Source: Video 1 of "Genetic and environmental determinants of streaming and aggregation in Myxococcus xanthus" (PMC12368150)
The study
The authors film the rod-shaped soil bacterium Myxococcus xanthus on starvation agar, in wild type and two motility mutants. They set out to define 'streams' (regions of locally aligned, co-moving cells) by cell movement, local alignment, local density and persistence, and to test how streams relate to the initiation of aggregates.

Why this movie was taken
It is the basic description of wild type (DK1622) at low cell density, 2.0 x 10^9 cells/mL, spotted on 1% agarose with TPM starvation buffer. A minority of cells (diluted 1:20) express tdTomato and appear white; the unlabelled majority is not visible. The cell suspension was not homogeneous, so some small clumps were present from the start. Single panel, a 400 by 400 pixel crop of a wider field; one frame per minute, clock printed from 0 to 409 min. At 0 min the cells had been on the agar about 5 min. A phase label is printed in some frames. Scale bar 50 µm.

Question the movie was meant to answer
How do the movement, alignment and local density of starving wild-type cells change over time, and do streams or aggregates appear, and if so when and where?

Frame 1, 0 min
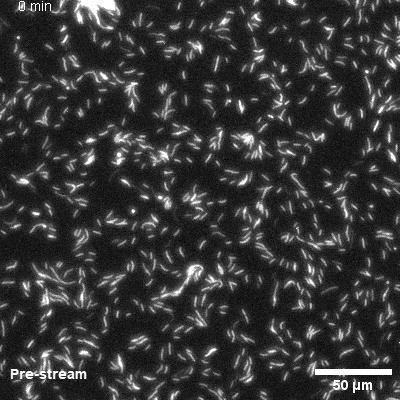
These are *Myxococcus xanthus* cells, flexible rods that glide over surfaces without flagella. From other work, they have two motility engines: type IV pili, which extend from the leading pole, grip exopolysaccharide or neighbouring cells and retract (S-motility), and Agl-Glt complexes, which push against the surface at focal adhesions (A-motility). MglA and its partners set which pole leads, and the Frz pathway tunes how often the poles swap and the cell reverses. Starvation normally triggers signalling that gathers cells into mounds, which can become spore-filled fruiting bodies. The experiment asks whether contact, alignment and reversal control first organise cells into co-moving streams, and whether aggregates arise from them.

About five minutes after plating, the population is still largely disordered. Neighbouring tdTomato cells point in many directions, and alignment extends only to small side-by-side groups or short chains. The dense clump at the upper edge, fringed by radiating cells, and the hooked one below the centre are probably leftovers from the uneven suspension; starvation has had too little time to build developmental aggregates. Only about one cell in twenty is labelled, so the dark gaps probably hold unseen neighbours. One frame cannot show movement, but nothing here resembles an extended stream, consistent with the pre-stream label.

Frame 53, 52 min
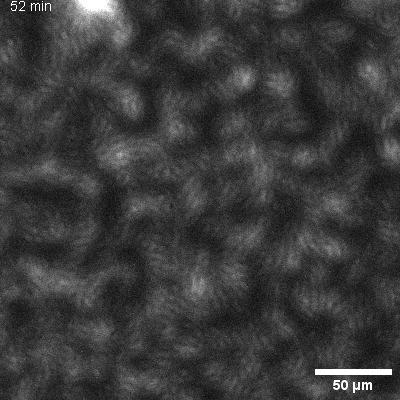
The cells are gliding and reshuffling from the start: within nine minutes the small groups of rods have changed partners and positions, while a few round, non-moving bodies stay put, so this is motility rather than drift of the field. The hooked clump below the centre straightens into a compact bundle by 9 min, then broadens and fades into its surroundings by about 35 min. Its cells probably slid along one another, with rod-to-rod contact and perhaps pilus pulling aligning them before they spread out. That supports its being a loose leftover of plating. The clump at the upper edge persists.

Focus is progressively lost, so the soft patches at 52 min are probably defocused groups of tdTomato cells, and neither their blur nor their dimming shows aggregation or loss of cells. Short aligned patches can be glimpsed along the way, but no long, persistent stream. The pre-stream label is gone by 35 min, yet these frames alone cannot establish that streaming has begun.

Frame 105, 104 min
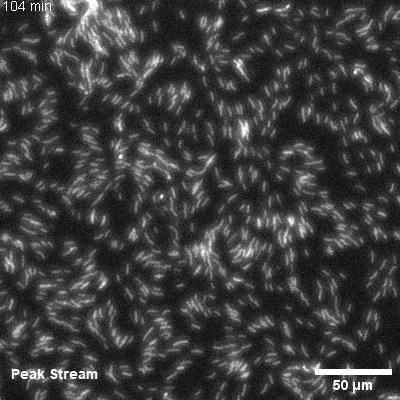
The starving cells are now organising into streams. The rods that come back into focus at 61 min already share orientation with neighbours 10-20 µm away, which they did not at 0 min, although many still lie in small groups with mixed headings; alignment therefore rose behind the defocus. By about 87-95 min neighbours line up across curved bands tens of micrometres long, and the peak-stream label appears at 95 min. The bands are fluid: the one running through the centre is rearranged by 104 min, while a few round bodies barely move. Rods that can be followed from minute to minute glide along their long axes at 2.5-3 µm/min, faster than at the start, and about half of the moving ones reverse between successive steps until 90 min, then about two in five. Aligned neighbours head opposite ways as often as the same way, so these bands are shared axes with two-way traffic. Gliding rods probably align when they collide, with pili and deposited slime helping to hold them together.

The clump at the upper edge keeps a dense core while a fan of aligned rods spreads from it, so it looks like a plating leftover shedding cells rather than a growing aggregate. No new mound has formed, so streams precede aggregation here.

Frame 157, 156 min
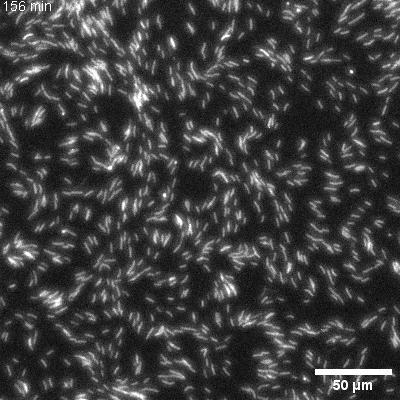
The streams keep forming and dissolving rather than maturing into fixed routes. Around 113-121 min, under the peak-stream label, which lasts to 124 min, aligned bands sweep through the centre. At 130 min rods curl around a round, nearly stationary body left of centre; nine minutes later that swirl has opened into straighter files, and a long band runs down the centre-right. By 156 min the pattern is patchier, with headings that differ between patches, yet rods 10-20 µm apart are still about as well aligned as under the label, so the local order behind streaming has not clearly waned. About two in five of the moving rods that can be followed reverse between successive minutes, so bands probably lose cells by reversal and turning about as fast as collisions recruit them.

The plating clump at the upper edge keeps a bright core to about 139 min, spreads into a broad wedge of aligned rods, and has lost that core by 156 min, though its edge of the field stays crowded. Neither the swirl nor any dense bundle persists as a mound. The sharper rods from 124 min reflect refocusing.

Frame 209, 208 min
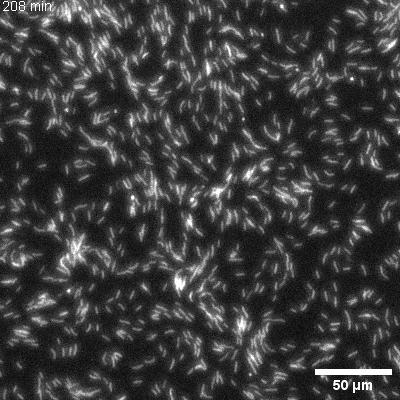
The cells still form streams at first, then lose much of their longer-range order. By 165 min tdTomato cells line up in a broad band from the upper left through the centre, fanning out toward the right, with another band rising from the lower left. By 173 min these have bent into curved, partly swirling files. From about 184 min rods 10-20 µm apart are clearly less aligned than at the stream peak, and at 191 min order is mostly reduced to short side-by-side groups with differing headings. Collisions probably keep realigning the rods, while turning and reversals undo the bands, without a fixed track being laid down. Streaming is now waning, and the followed rods reverse somewhat less often than before, in about three of ten steps by 208 min.

A broad crowd above and left of the centre reaches about 1.4 times the mean labelled density near 186 min and has thinned to about 1.2 by 208 min. Small, dense knots with splayed rods stand out in the lower half by 208 min, and similar ones lie nearby at 199 min. Cells may be jamming where differently oriented groups meet, perhaps held by pili and exopolysaccharide. These episodes are too short to call nascent aggregates, and no mound is established. The softness around 173-182 min is defocus, so brightness there is a poor guide to density.

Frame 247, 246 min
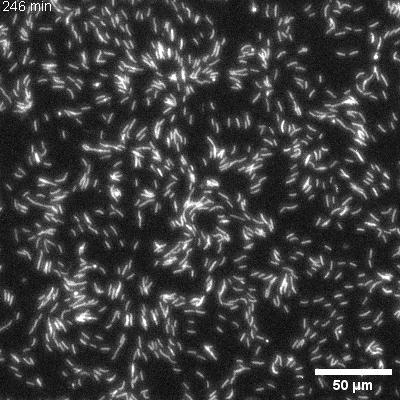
The cells take apart the dense knots that appeared around 208 min, so these were temporary jams rather than nascent aggregates. The lower-centre knot becomes a packet of side-by-side rods by 214 min, flattens, briefly encloses a small label-poor centre at 223 min, stretches by 227 min and opens into a broad fan of aligned cells at 233 min; by 240 min they have scattered among their neighbours. The knot left of centre likewise draws out into a bundle and is gone by 240 min. Contact and pilus-exopolysaccharide adhesion probably held the cells together briefly, but gliding still lets them leave.

The rods meanwhile run for longer between reversals: of those that can be followed, only about one in five now turns back between successive minutes, against half at 61-90 min. From other work, longer runs toward crowds help aggregation, so this may prepare the population to gather. Alignment survives mostly as short files and fans with differing headings. At 246 min a curved file bends around a label-poor gap in the centre, where rods were differently arranged six minutes earlier; such gaps may hold unlabelled cells. Streaming remains patchy, and no local crowding has yet become self-sustaining.

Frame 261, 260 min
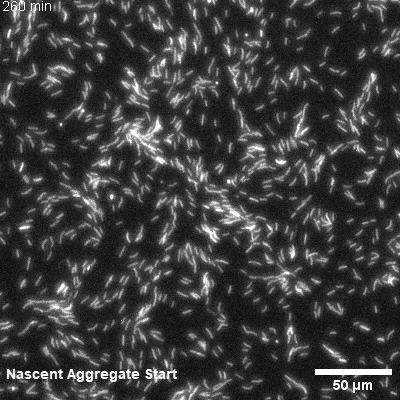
The cells are turning a local swirl into a longer aligned stream and beginning to crowd the central region, as the nascent-aggregate label appears at 260 min. The central curved file breaks up by 251 min. By 253-255 min, rods there wrap into nested arcs, which open into straighter files by 258 min. At 260 min a loose, patchy band runs diagonally from a dense knot of splayed rods, above and left of the centre, down through the centre toward a smaller star-shaped convergence.

That upper knot is the densest spot in the field, at about twice the mean labelled density over some 25 µm, more than any earlier knot away from the plating clump. Within 50 µm of the centre the labelled signal has also risen slightly since 246 min, from about 1.2 to 1.3 times the field mean. The knot is a good candidate for the new aggregate, though the label does not say where it is and it is only a few minutes old; another packet, near the round body left of centre, loosens within two minutes. From other work, C-signalling at cell contacts and fewer reversals can favour accumulation, and reversals are indeed rarer here than during peak streaming. Colliding streams may be trapping cells, and persistence will distinguish an aggregate from another jam.

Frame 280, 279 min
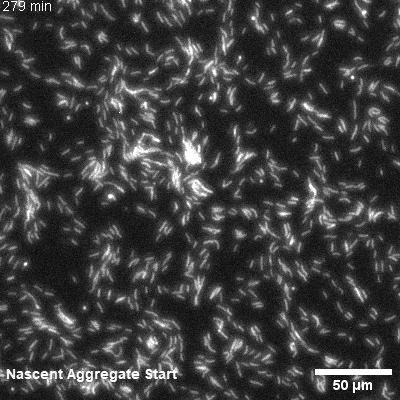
The cells keep accumulating in one crowded neighbourhood above and left of the centre, even though its packing changes every few minutes. The knot there stays crowded to 263 min, curls into arcs by 266 min, then opens into a mesh of files by 270-273 min while its density rises further, to about 2.3 times the field mean. As the diagonal stream breaks up, rods also gather about 35 µm away, just beside that mesh. By 276 min they form a tight side-by-side packet, and by 279 min a dense core with splayed rods, with a smaller hooked cluster just below. The mesh and these clusters together now make one patch roughly 95 by 60 µm. The star-shaped convergence disperses.

The knot therefore did not vanish as a jam: the accumulation spread toward the centre, and the labelled signal within 50 µm rose from about 1.3 to 1.5 times the field mean. Streams meeting there probably supply cells, and trackable rods in the crowd advance more slowly than those in sparse areas, so contact probably delays their escape. The bright core suggests closely packed, possibly overlapping tdTomato cells, but layering cannot be resolved. This is a nascent aggregate in the sense of a persisting local gain, still loose and unsettled.

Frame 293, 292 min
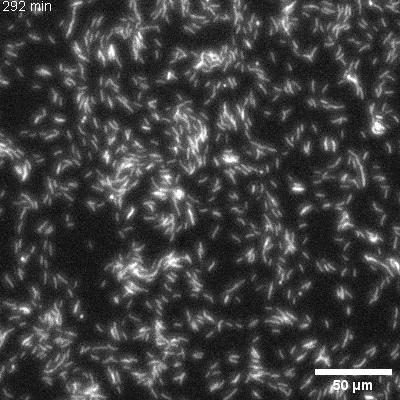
The cells undo the compact cluster without giving up the crowded site. The dense core and hooked cluster are still distinct at 281 min; by 283 min their rods have drawn out into a curved file sweeping around the mesh beside them. This becomes a narrow bundle with a splayed packet below by 288 min, and nested arcs curl up near the round body by 290 min. At 292 min two loose, aligned patches and a smaller packet remain. The densest focus thins from about 2.1 to 1.8 times the mean labelled density, but the signal within 50 µm stays near 1.45 times the mean, so cells are repacked locally and spread out rather than dispersed. The accumulation outlives any one packing, probably because slow movement in the crowd delays departure while passing files add cells.

About 60 µm away, toward the upper edge, a star-shaped convergence keeps its place while its rods reorient into a compact, mesh-like patch. It is smaller and less dense than the central crowd, so it is a secondary knot rather than a better candidate. The nascent-aggregate label ends after 289 min, which does not show that aggregation has ended.

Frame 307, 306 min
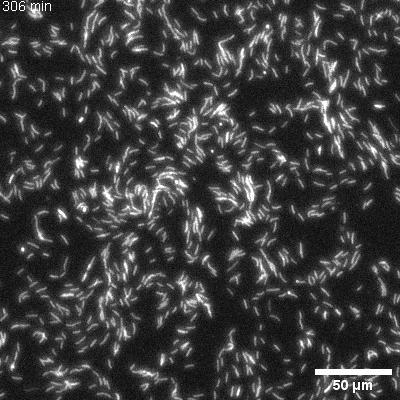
The cells keep the central neighbourhood crowded while one knot outside it disbands. The star-shaped patch toward the upper edge is still compact at 294 min, but by 297-301 min its rods have drawn out into an elongated aligned patch, and by 306 min only loose files and hooked packets lie near its old site. It was thus a longer-lived jam.

Around the round body, the rods keep repacking. A curled file below it closes into a swirl at 294 min, splays by 297 min and is gone by 304 min. Above it, a tight packet opens into an arch bordering a label-poor gap, and by 304 min a file runs down the arch's far side. Although no compact core is present, the labelled signal within 50 µm holds near 1.5 times the field mean throughout, so the nascent accumulation persists without growing. Rods probably turn along their neighbours and feed into the next bend, while slow movement in the crowd delays escape without stopping it.

Toward the right edge, an aligned band extends from a branched convergence by 304-306 min, so streaming continues. Refocusing at 306 min makes rods look more separate, so dimmer cores do not by themselves mean lower density.

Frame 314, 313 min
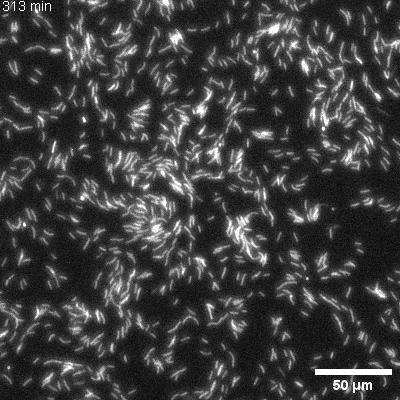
The cells feed the crowded region left of centre into its most compact swirl for some time. The arch of 306 min is reshaped within two minutes as rods line its inner side, and by 310 min it has become nested arcs hooking around the edge of the label-poor gap. By 312 min the rods below close into a rounded whorl, roughly 35 µm across, which has a bright core at 313 min and aligned files abutting its upper edge. Rods probably follow their neighbours around the bend, so a curved path keeps returning them to the same spot, though circling itself is not resolved. The neighbourhood gains cells again meanwhile: the labelled signal within 50 µm climbs from about 1.5 to 1.6 times the field mean. The whorl itself may prove brief, but it is the latest packing of a crowd that has held this area since about 260 min.

Across the gap, a splayed packet stretches into a file by 308 min, repacks as a dense bundle by 310-311 min and remains crowded at 313 min. Toward the right edge, the aligned band bends into arcs around another label-poor gap, so streams there are still being rerouted.

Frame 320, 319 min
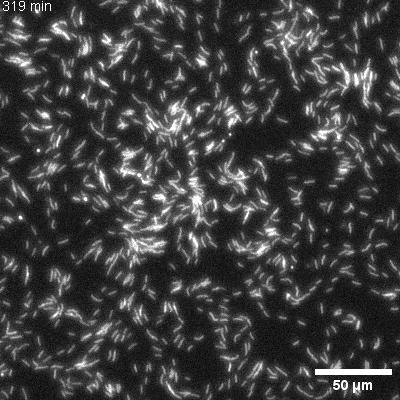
The cells open the whorl after only a few minutes, but not the crowd that contains it. The whorl is still dense at 314 min, but by 315-316 min its rods fan out toward the label-poor gap and form side-by-side files along that edge. They gather there as a splayed packet at 317 min and a star-shaped convergence at 318 min, which narrows into an upright bundle by 319 min. Other rods lie in a flatter packet along the whorl's old lower side. Curved paths probably recycle cells only until reversals or collisions with passing files redirect them outward.

Across the gap, the dense bundle curls into a hook, surrounds a small label-poor centre by 317 min, then opens into a broad arc. Above the old whorl, another packet condenses at 317-318 min and has splayed somewhat at 319 min. The labelled signal within 50 µm stays near 1.6 times the field mean while these foci shift within minutes, so contact and slow movement probably hold cells in the neighbourhood without yet anchoring them at one point.

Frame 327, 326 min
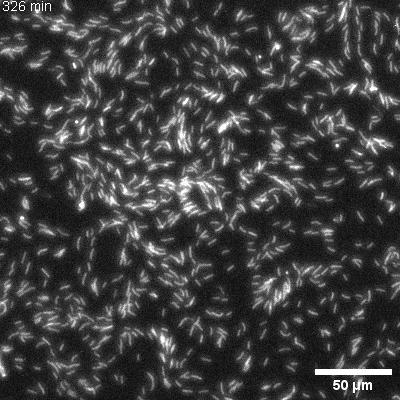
The cells turn the upright bundle into a dense stream within a minute, then bend that stream into a new ring. At 320-322 min the rods pack into a curved file roughly 50 µm long. Its far end bends downward by 324 min and it loosens into parallel files at 325 min; by 326 min rods encircle a small label-poor centre. The leading rods probably turned where they met cells on other headings and their followers kept contact, though circling itself is not visible, and unlabelled cells may fill the centre.

The packet above narrows into an upright bundle that remains crowded at 326 min. The flatter packet below stretches into a narrow diagonal file and then thins, while another dense packet forms lower right of the ring by 325-326 min. The ring is only a minute old, yet the crowd around it stays near 1.55 times the mean labelled density within 50 µm, so the nascent accumulation again outlasts each arrangement of its cells.

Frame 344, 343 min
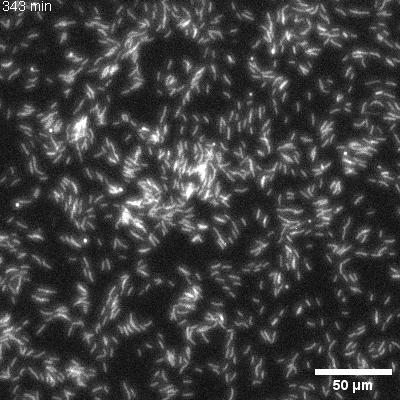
The cells condense the long-lived central crowd into a denser patch. By 329 min the ring has flattened into a diagonal stream that persists through 332 min. Its rods bunch into a bright core at 334 min and splay into fans at 337 min. By 343 min they belong to a patch about 70-80 µm across with several dense cores, centred within roughly 20 µm of the old ring and reaching about 2.5 times the mean labelled density. The stream probably funnels rods into others on different headings, and followed rods in crowded places glide at about 2.4 µm/min, against nearly 3.8 where labelled cells are sparse, so slowing probably delays their exit. Beyond 75 µm the labelled signal has dropped to about 0.88 of the field mean, consistent with cells being drawn from the surroundings.

A second packet, farther left, is crowded by about 332 min and still compact at 343 min. Meanwhile the upright bundle shortens into a block at 329 min and is gone by 332 min, and the packet lower right of the ring bundles tightly at 334 min, then loosens by 340 min. The central patch is a nascent aggregate with a measurable gain of labelled cells, though its cores still shift.

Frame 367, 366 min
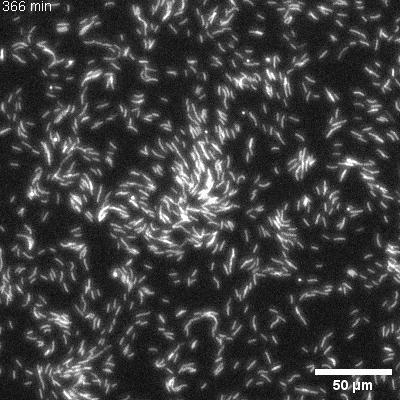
The cells hold the central patch together and add to it while its interior keeps rearranging. At 347 min tdTomato rods form a rounded lobe around the stationary body beside an upright packet. By 351-354 min they converge on a star-shaped focus at the patch's lower edge, with a stream running into it from above. The focus loosens by 358 min, two lobes are distinct at 362 min, and by 366 min aligned rods sweep down and curl around the lower side, in a patch about 80 µm across with its densest part near the 343 min core. Over these minutes the labelled signal within 40 µm of the patch climbs from about 1.9 to 2.2 times the field mean, so there is a net gain.

Cells may circulate or exchange here, with slow movement in the crowd and perhaps contact-dependent suppression of reversals delaying escape. The rods that can be followed nearby show no clear average movement inward, but a gain this gradual needs only a small excess of arrivals. The separate packet farther left loosens by 351 min, so crowding alone does not ensure persistence. Another crowded patch recurs near the lower left edge. Sharper rods at 366 min reflect refocusing; the central accumulation remains loose, not a visible mound.

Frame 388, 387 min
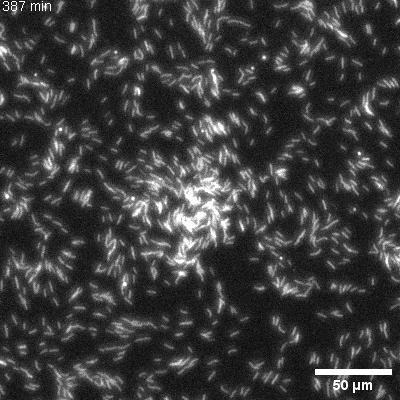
The cells are compacting the central patch and adding to it, the strongest accumulation so far. Rods still curl around its lower side at 370 min, and at 376 min they form nested arcs above a tight whorl. By 380-384 min two dense cores lie one above the other, with files of rods reaching the patch from above. By 387 min these have nearly merged into an irregular core roughly 40 by 60 µm, within about 15 µm of the 366 min focus, with looser rods around it. The labelled signal within 40 µm rises from about 2.2 to 2.4 times the field mean, the densest part reaches about 3.5 times, and the area beyond 75 µm falls to about 0.82, so cells are being redistributed toward this site.

Rods in the core cross at many angles and look brighter than before, suggesting tight packing and perhaps overlapping layers, though slight defocus also blurs them together. In other work, cells inside aggregates have shorter runs and longer stops, and runs toward aggregates last longer, biasing net entry [PMC7363006]. Followed rods in this movie also move more slowly where labelled cells are crowded, so similar trapping is probable, with streams as suppliers. The lower-left crowded patch has meanwhile loosened into files, so accumulation remains site-specific.

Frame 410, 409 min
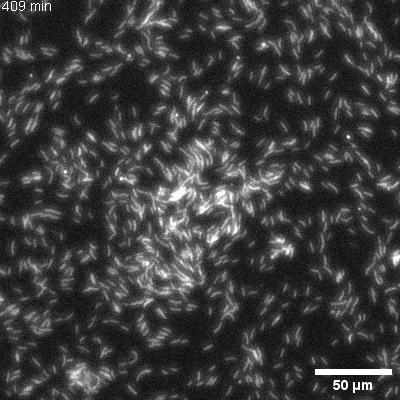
The cells loosen the compact core but stay at the central site, so the growth in density has paused rather than reversed into dispersal. The core is still dense at 391 min, stretches by 394 min, and by 398 min its rods wrap into a whorl about 45 µm across, with an aligned stream joining from above. The whorl opens by 402 min, and rods encircle a less dense centre again at 405 min. By 409 min they form two connected lobes about 45 µm apart, in a looser patch roughly 100 µm across. The labelled signal within 40 µm eases from about 2.4 to 2.2 times the field mean, yet within 60 µm it holds at about 1.75, so cells spread out without leaving.

Streams probably feed this site: rods followed 55-85 µm away drift inward by roughly half a micrometre per minute on average, a weak bias. A second crowded patch at the lower left edge lasts from 398 to 409 min, too briefly to separate from a jam. Over the movie, streams came first and most knots dissolved, but one central crowd has lasted about two and a half hours, since about 260 min, shifting gradually and gaining cells. It is a nascent aggregate with unsettled structure, not a fruiting body.

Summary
Starving *Myxococcus xanthus* rods glide, collide and align. From other work, pili, surface adhesions and controlled reversals drive this. At 0 min the tdTomato cells were disordered apart from plating clumps; the one at the upper edge kept a dense core to about 139 min and lost it by 156 min. Local alignment had already risen by 61 min, and by 87-95 min neighbours lined up into bands tens of micrometres long, with the peak-stream label at 95-124 min. The bands repeatedly bent, swirled and reformed, then order declined from about 180 min. Followed rods moved along their axes at about 3 µm/min and reversed ever less: half of the moving ones turned back between successive minutes at 61-90 min, about one in five by 225-275 min. Knots at about 208 min dissolved. From about 260 min one central crowd persisted through many short-lived packings, shifted a few tens of micrometres, and gained cells to a peak at about 387 min before loosening into two lobes. Streams probably supplied cells, while slower movement in the crowd delayed escape. No stable mound or fruiting body formed.

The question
The movie answers much of it. Cells moved from the earliest frames. Alignment between rods 10-20 µm apart was absent at 0 min, clear by 61 min, strongest around 95-156 min and much weaker after about 184 min, though short streams recurred (for example 320-322 min). Neighbours in aligned bands moved opposite ways as often as together, so the streams carried two-way traffic. Streams preceded aggregation. Labelled signal within 50 µm of the crowd's centre rose from about 1.2 times the field mean at 246 min to 1.5 by 272 min, 1.6 by 319 min and 1.8 by 387 min, while areas beyond 75 µm fell from about 0.91 at 256 min to 0.82. This places the start of the accumulation close to the printed label at 260 min. With one cell in twenty labelled, defocus recurring and only a third to half of the rods followed unambiguously, true density, layering and the routes of entry were not resolved.

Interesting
1. Reversals became rarer before the crowd formed, and alignment fell at the same time. Longer runs may let cells reach and feed a crowd even as streams fade. Fairly sure of the fall, unsure of its role. Test: repeat in *frz* mutants with fixed reversal rates and measure when the crowd starts.

2. The crowd persisted and grew while its foci shifted within minutes. Slower movement in crowded places, seen here, could be enough; a deposited slime or exopolysaccharide patch could also retain cells. Fairly sure of the pattern, unsure of the cause. Test: stain exopolysaccharide during filming and track single cells' residence times.

3. By the authors' description, the mutant keeping only A-motility streams without forming a nascent aggregate, and the one keeping only S-motility forms a late one without streams. So streams may speed aggregation without being sufficient or strictly required. Moderate confidence, since each mutant also moves differently. Test: compare crowd gain per unit of stream cover across the strains.

